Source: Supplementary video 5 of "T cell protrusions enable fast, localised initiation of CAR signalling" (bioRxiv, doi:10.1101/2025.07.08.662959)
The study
The authors film Jurkat T cells (human T cell line) carrying a HER2-specific chimeric antigen receptor (CAR) as they meet HER2-positive SK-BR-3 breast cancer cells. They ask how signalling proteins are arranged on actin-rich protrusions and on the main cell body membrane.

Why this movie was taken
To follow the kinase ZAP-70, which acts downstream of the CAR, together with the receptor. The Jurkat cell expresses HER2-CAR-GFP and ZAP-70 tagged with Halo at its own gene (CA-JFX650 dye); the SK-BR-3 cell is stained with CellMask Orange, a plasma membrane dye. Colours are not stated; from the frames, magenta is probably the SK-BR-3 cell (top), yellow the CAR and cyan ZAP-70 (T cell, below). Single merged panel, live confocal, 37 °C. The printed clock runs from 00:00 to 02:36 (min:s), 40 frames, 4 s apart. Scale bar probably 5 µm (not stated for the movie).

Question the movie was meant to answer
Do the distributions of the CAR and ZAP-70 in the T cell change during the encounter with the target cell, and if so where and when?

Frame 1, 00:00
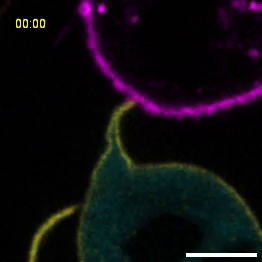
The Jurkat T cell is probing the SK-BR-3 cell with a protrusion and does not yet look engaged in signalling. Its tapering extension bends so that the tip touches, or nearly touches, the cancer cell's CellMask-stained membrane, while the two cell bodies remain apart. Actin probably supports this extension, though it is not labelled here.

HER2-CAR-GFP is the receptor that should bind HER2 on the target. In typical CARs, binding leads Lck to phosphorylate ITAM motifs on the receptor tail. ZAP-70 then docks there from the cytosol through its paired SH2 domains, becomes activated and phosphorylates adaptors such as LAT. Movement of ZAP-70 from cytosol to membrane would therefore report receptor triggering, and CAR clustering would report where it engages antigen.

At present the CAR lines the whole T cell surface, including a second thin protrusion that reaches away from the target. It looks stronger on the thin processes, perhaps only because their opposing membranes blur together. ZAP-70 fills the cytoplasm, is largely absent from what is probably the nucleus, and extends into the protrusion's base without a rim at the membrane. Neither protein is clearly concentrated at the tip, so this is close to a baseline, although contact may have begun before filming.

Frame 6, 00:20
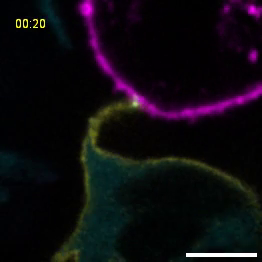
The T cell has probably begun CAR signalling at the very tip of its protrusion. A compact spot rich in both ZAP-70 and CAR appears faintly at the contact by 00:12, and is distinct and brighter by 00:16-00:20. ZAP-70 there rises from the cytoplasmic level or below to more than twice it, while CAR reaches about twice its level on the bare shaft. Overlap with the target's CellMask stain gave no such spot at 00:00, so the two proteins gather together. The likely cause is HER2 binding, which would cluster CARs and let their phosphorylated ITAMs capture ZAP-70 arriving by diffusion. At 4 s per frame neither protein clearly leads, and phosphorylation is not measured.

Recruitment is local: the shaft still carries mainly CAR, and ZAP-70 stays cytoplasmic in the body with no rim at the membrane. The tip holds its place on the cancer cell while the protrusion's base swings sideways and the shaft bows, which suggests that receptor-ligand bonds anchor it. The cell bodies remain apart, so a broad synapse was not needed to start this recruitment.

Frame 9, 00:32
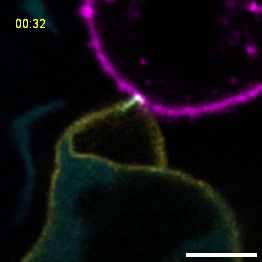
The T cell's signalling patch now extends back from the contact into the protrusion. ZAP-70 overlapping the CAR changes from a spot into a short rod by 00:24, then reaches roughly 1 µm back along the shaft as the tip brightens. Continued HER2 binding probably keeps adding phosphorylated CARs that hold ZAP-70. The rod lies largely beyond the visible CellMask membrane, so triggered receptors may be spreading backward, or the tip may simply have turned into the focal plane. CellMask overlap adds to the brightness at the very tip, but not along the rod.

The T cell body shifts sideways, and the bowed shaft straightens while its tip stays put, strengthening the case for an anchored, probably tensioned, tether. A second CAR-lined process appears between the body and the contact region, faint at 00:28 and clear at 00:32. It probably moved into focus rather than growing. It shows no ZAP-70 enrichment, and the body membrane still has no ZAP-70 rim, so recruitment remains confined to the engaged tip region.

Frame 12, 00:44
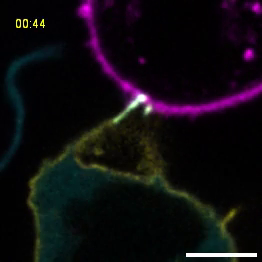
The T cell is extending its signalling patch along the first protrusion and has probably begun signalling at a second contact. The ZAP-70/CAR rod brightens and lengthens from roughly 1.2 to 2.6 µm in 12 s while its tip stays on the cancer cell. By 00:44 a faint CellMask signal also follows most of the rod, fading toward its rear, and is missing from the bare shaft behind. A thin process or strand of cancer cell membrane therefore probably lies along the protrusion, so the rod may be a lengthening contact in which new CARs meet HER2, rather than triggered receptors spreading beyond contact. Retrograde actin flow, which could run at about this speed, roughly 0.1 µm/s, might draw bound receptors and attached target membrane backward together.

A second ZAP-70-rich spot emerges near the target by 00:36 and brightens at the end of the previously unenriched CAR-lined process. CAR haze now fills the gap between the two processes, so they may be edges of one membrane fold. A thin process on the T cell's far flank, away from the target, carries CAR without evident ZAP-70, and the body still lacks a ZAP-70 rim; both support contact-dependent recruitment.

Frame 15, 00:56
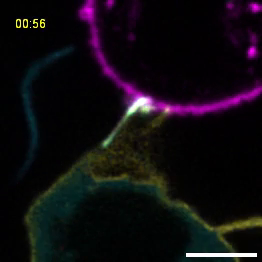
The T cell is extending its ZAP-70-rich domain toward the body, still in step with a strand of cancer cell membrane, and is gaining a further contact. The rod lengthens steadily from about 2.6 to 4.1 µm, roughly 0.13 µm/s, while its tip stays on the cancer cell. A thin CellMask line, about a tenth as bright as the target's edge, now runs along it almost to its rear end. The domain is thus probably an elongating contact between two thin membranes: the target strand may be pulled out by the T cell, through actin flow or withdrawal of its shoulder, or may be a cancer cell process already lying there. Thinning and dimming of the rod's middle fit stretching. The brighter rear spot could be receptors gathered at the strand's tip. CellMask also begins to thicken around the first contact, as if target membrane is being tented out.

The second ZAP-70 spot merges with the first contact, making a broader patch. A third CAR-lined process reaches the CellMask membrane at 00:52; CAR brightens there by 00:56 and ZAP-70 just appears, still weak. CAR haze fills more of the gap, supporting a membrane fold. The outward-facing process looks longer but remains unenriched, and the body has no ZAP-70 rim.

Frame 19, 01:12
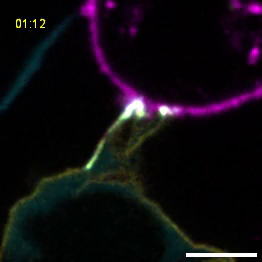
The T cell has now very probably triggered its CARs at the third contact. ZAP-70, just detectable there at 00:56, roughly doubles by 01:00, reaches the display ceiling by 01:04, and spreads beside the contact along the target membrane to about 1.4 µm by 01:12. CAR had begun to brighten there at 00:52, so clear ZAP-70 signal trails it by only about 4 s, one frame. The shaft behind carries CAR without evident ZAP-70 enrichment, so recruitment again starts at the contact.

On the first protrusion, the enriched domain lengthens from about 4.1 to 5.7 µm and its rear reaches the junction with the body. A dim middle now separates the contact patch from a bright rear segment, yet the CellMask line continues through that middle, along the outer side of the shaft, to the rear segment. The rear segment therefore seems still to be joined to the cancer cell by a thin strand of its membrane. Stretching as the body shifts sideways, or rearward transport of CARs bound to that membrane, could separate the two ends. CellMask keeps thickening around the first patch, which fits traction on the target. ZAP-70-containing cytoplasm appears in a wedge beside the rear segment, and enrichment stands out against it. Beyond the junction, the body membrane still lacks a ZAP-70 rim.

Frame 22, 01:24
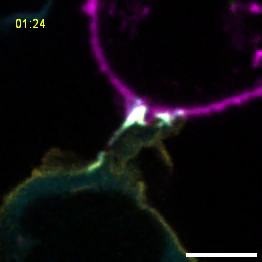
The T cell is turning its cluster of thin contacts into a broader, cytoplasm-filled bridge, while triggered receptors gather at its two ends. Dim ZAP-70-containing cytoplasm fills more of the space between the first and third processes, so these were probably edges of one protruding fold.

At the cancer cell, the first ZAP-70/CAR patch fills into a compact wedge beneath a tented, thickened stretch of CellMask membrane, and the third contact spreads along the target to about 2 µm, though the two stay separate. The middle of the first shaft loses most of its CAR and ZAP-70, but a faint CellMask strand still spans most of it. The front of the rear segment retreats by just under 1 µm toward the body while its rear end barely moves, so the segment shortens and bends onto the body's shoulder. Receptors held on the target strand and drawn rearward until they pile up at the base would fit; reshaping of the base could contribute.

This is the first clear enrichment at the body's edge. A new CAR-lined spur pointing away from the target, and CAR-containing ruffles on the body's outer shoulder, show no matching ZAP-70 enrichment, so recruitment still tracks contact-derived membrane.

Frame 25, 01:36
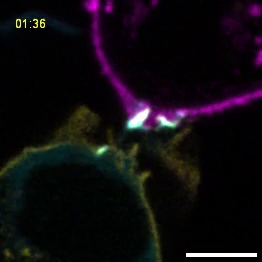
The T cell body is moving toward the cancer cell while its receptor signalling stays concentrated at the contacts. The nucleus and front edge advance by about 2 µm as the flank swings sideways, so the body is probably being pulled in, or crawling, along its anchored processes. The connecting shaft and cytoplasm, with the CellMask strand beside them, fade from view by 01:36, which weakens the earlier reading of a steadily broadening bridge. The bridge has probably tilted out of focus, since the contacts and body keep their positions as if still linked, but breakage cannot be excluded.

The first ZAP-70/CAR patch persists, somewhat smaller, and the second reshapes into a hook. A tongue of CellMask-stained membrane lies between them, and the tented target membrane beside the first patch stays thick, consistent with sustained traction. The rear segment shortens to about 1.1 µm and lies on the body's edge as a discrete cluster. A faint speck of CellMask stays beside it, so it may retain the end of the drawn-out target membrane, still attached or pinched off, and with it the HER2 that keeps CARs and ZAP-70 clustered. CAR-containing ruffles expand on both sides without ZAP-70 enrichment, so active protrusion alone does not recruit it.

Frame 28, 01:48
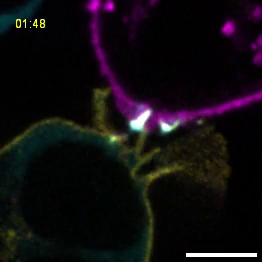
The T cell is drawing its body closer to the target while sending out new CAR-bearing protrusions, and ZAP-70 stays concentrated at the older contacts. The body's leading shoulder advances by roughly 1.5 µm. A CAR-lined shaft appears between body and first patch at 01:40 and reaches the patch by 01:44, supporting a persisting link rather than breakage, though it may be a new process.

The first patch holds steady and the second compacts from a hook into a wedge. The cluster on the body's edge moves with the body towards the contact but shrinks by about half and dims. CellMask still marks it, as a speck at 01:40-01:44 and a short streak reaching toward the first patch at 01:48, so the cluster probably still holds cancer cell membrane. Its receptors may be dispersing, losing ZAP-70 or being internalised, or it may be leaving focus.

On the outer side, two spurs lengthen, one by about 2 µm, and a CAR-containing sheet spreads towards the target, probably driven by actin polymerisation. They lack ZAP-70 enrichment, except for a tiny spot appearing at 01:48 where the sheet nears the cancer cell, perhaps another triggering site. The opposite ruffle narrows into a column approaching the target, still without enrichment.

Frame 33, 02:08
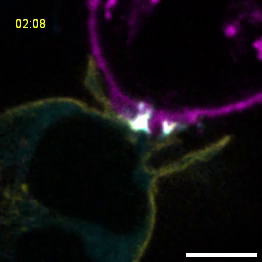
The T cell body has closed onto the first signalling contact, turning a protrusion-tip contact into one that borders the cell body. The gap between shoulder and patch, about 1.5 µm, disappears by 02:00, and ZAP-70-containing cytoplasm now reaches the patch's rear. This confirms a persisting link and fits actomyosin shortening of the tether, or crawling along it.

The first patch broadens towards the body, and a small lobe overlapping CellMask brightens on its target side, perhaps where the two membranes interdigitate. The cluster on the body's edge fades and blends into the patch's flank by 01:56-02:00, so it may have merged with it rather than dispersed. The second patch becomes slightly more compact. Body membrane away from contact still has no ZAP-70 rim.

The column on the near flank bends along the cancer cell and lengthens, with cytoplasmic ZAP-70 inside but no enrichment. The outer sheet disappears by 01:56, while its spur extends to roughly 6 µm; the sheet may have folded, retracted or left focus. The tiny spot beside it did not grow into a patch.

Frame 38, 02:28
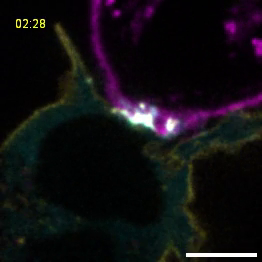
The T cell is converting its protrusion contact into a small, body-based signalling zone. The first ZAP-70/CAR patch widens from about 1.5 to 2.6 µm, spreading as a tapering, beaded band along the body edge pressed against the target. New HER2 binding as the membranes close probably adds triggered CARs; sideways spread of older clusters could contribute. The second patch remains compact and separated from the first by a tongue of CellMask membrane. The lobe on the target side resolves into a punctum, perhaps the tip of a T cell process indenting the cancer cell.

On the outer side, a CAR-bearing sheet spreads from the spur at 02:16, and by 02:24 ZAP-70-containing cytoplasm fills it, moving the body's edge outward about 2-3 µm. The near-flank column also broadens into the body, while its thin tip swings away from the target. Neither gains a ZAP-70 rim, despite abundant cytoplasmic ZAP-70. A tiny CAR/ZAP-70 spot brightens at the column's target-facing edge from 02:20, but it lies roughly 0.8-1.2 µm from the visible CellMask membrane, so direct contact is not shown; a thin target process outside the plane, or a retained cluster, could explain it.

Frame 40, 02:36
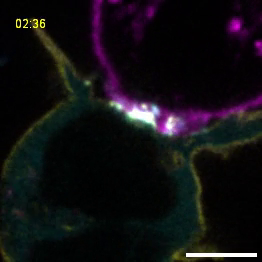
The T cell is fitting its body more closely against the cancer cell while its main ZAP-70/CAR domain remains confined to the contact zone. The dark gap beside the second patch closes as cytoplasm and the outer sheet reach the target bulge, and the nucleus shifts about 1 µm that way. A faint pale edge appears where the sheet meets CellMask membrane, perhaps early recruitment or mere overlap. The outer flank smooths, probably as folds are drawn in.

The first patch flattens along the target, its near-flank end splitting into beads, which suggests clusters rather than a continuous rim. A second punctum sharpens on its target side, supporting interdigitation. The second patch loosens and dims, perhaps rearranging or leaving focus.

The column swings further away, and its small CAR/ZAP-70 spot travels with it, now about 1.4 µm from the visible target membrane, so this cluster does not depend on contact seen in this plane. Elsewhere, non-contacting body membrane still has no ZAP-70 rim: recruitment began at protrusion contacts and spread mainly to body membrane brought against the target.

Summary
CAR binding to HER2 is expected to cause ITAM phosphorylation, which captures cytosolic ZAP-70 at the membrane. At 00:00 the Jurkat cell touches or nearly touches the cancer cell with one protrusion tip; CAR lines its surface and ZAP-70 is cytoplasmic. A spot rich in ZAP-70 and CAR appears at the tip by 00:12-00:20, becomes a rod about 2.6 µm long by 00:44, and its rear reaches the body junction by 01:12. From about 00:44 a thin strand of CellMask-stained cancer cell membrane lies along this rod, so it is probably a lengthening contact rather than signalling that has left the contact. Neighbouring processes signal at the target from 00:36; at the third, clear ZAP-70 follows CAR accumulation by about 4 s. By 01:24 the domain has separated into contact patches and a rear cluster on the body's edge, still accompanied by faint CellMask.

The body then advances, probably pulled along or crawling on its anchored processes, and closes onto the first patch by 02:00. By 02:28-02:36 the patch has spread as a beaded band along the body's contacting edge. Thus, protrusion contacts came first and a small body contact formed around them.

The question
Yes for ZAP-70, and very probably for CAR. ZAP-70 moves from diffuse cytoplasm (00:00) to the contacting tip (00:12-00:20), along the protrusion (00:24-01:12), onto the body's edge as a cluster (01:24) and into the contacting body edge (02:08-02:36). Non-contacting body membrane keeps its CAR lining without a ZAP-70 rim.

CAR concentrates at the same sites: by 00:16-00:20 it is about twice as bright at the tip as on the bare shaft, and roughly 1.5-fold brighter in the early rod. ZAP-70 rises more steeply, from about 0.2 to 0.7-0.8 of the displayed CAR signal, so overlapping membranes alone do not explain the rod. Display saturation in the later patches, and thin-process geometry, prevent absolute measurement.

The movie therefore answers well where and when ZAP-70 moves, and supports early CAR clustering. Phosphorylation is not measured, and this is one cell in one plane.

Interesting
1. The rod grew at about 0.1-0.13 µm/s together with a faint CellMask strand, and CellMask still spanned the gap after CAR and ZAP-70 had thinned there (01:12-01:24). The T cell may draw out a membrane tether by actin flow or retraction, or a cancer cell process may lie along it; either would extend triggering toward the body. Fairly sure of the strand, unsure of its cause. Test with a cancer-cell-specific membrane tag, volumetric imaging, labelled actin in each cell, and inhibitors of actin dynamics or myosin II.

2. The rear cluster on the body's edge carried a speck of CellMask at 01:36-01:48 before merging with the first patch by 02:00. It may have been target membrane on its way to trogocytosis, the transfer of target membrane and proteins to T cells known from other work (PMC8151334), or simply the tether's end. Moderately sure of the CellMask, unsure of detachment. Test with HER2 labelling and electron microscopy.

3. Target membrane thickens around the first contact from about 00:52, forms a tongue between patches, and carries CAR/ZAP-70 puncta on its target side by 02:36. T cell processes may indent the cancer cell, or traction may tent its membrane. Thickening is clear; its cause is uncertain. Test with correlative electron microscopy and traction measurements.

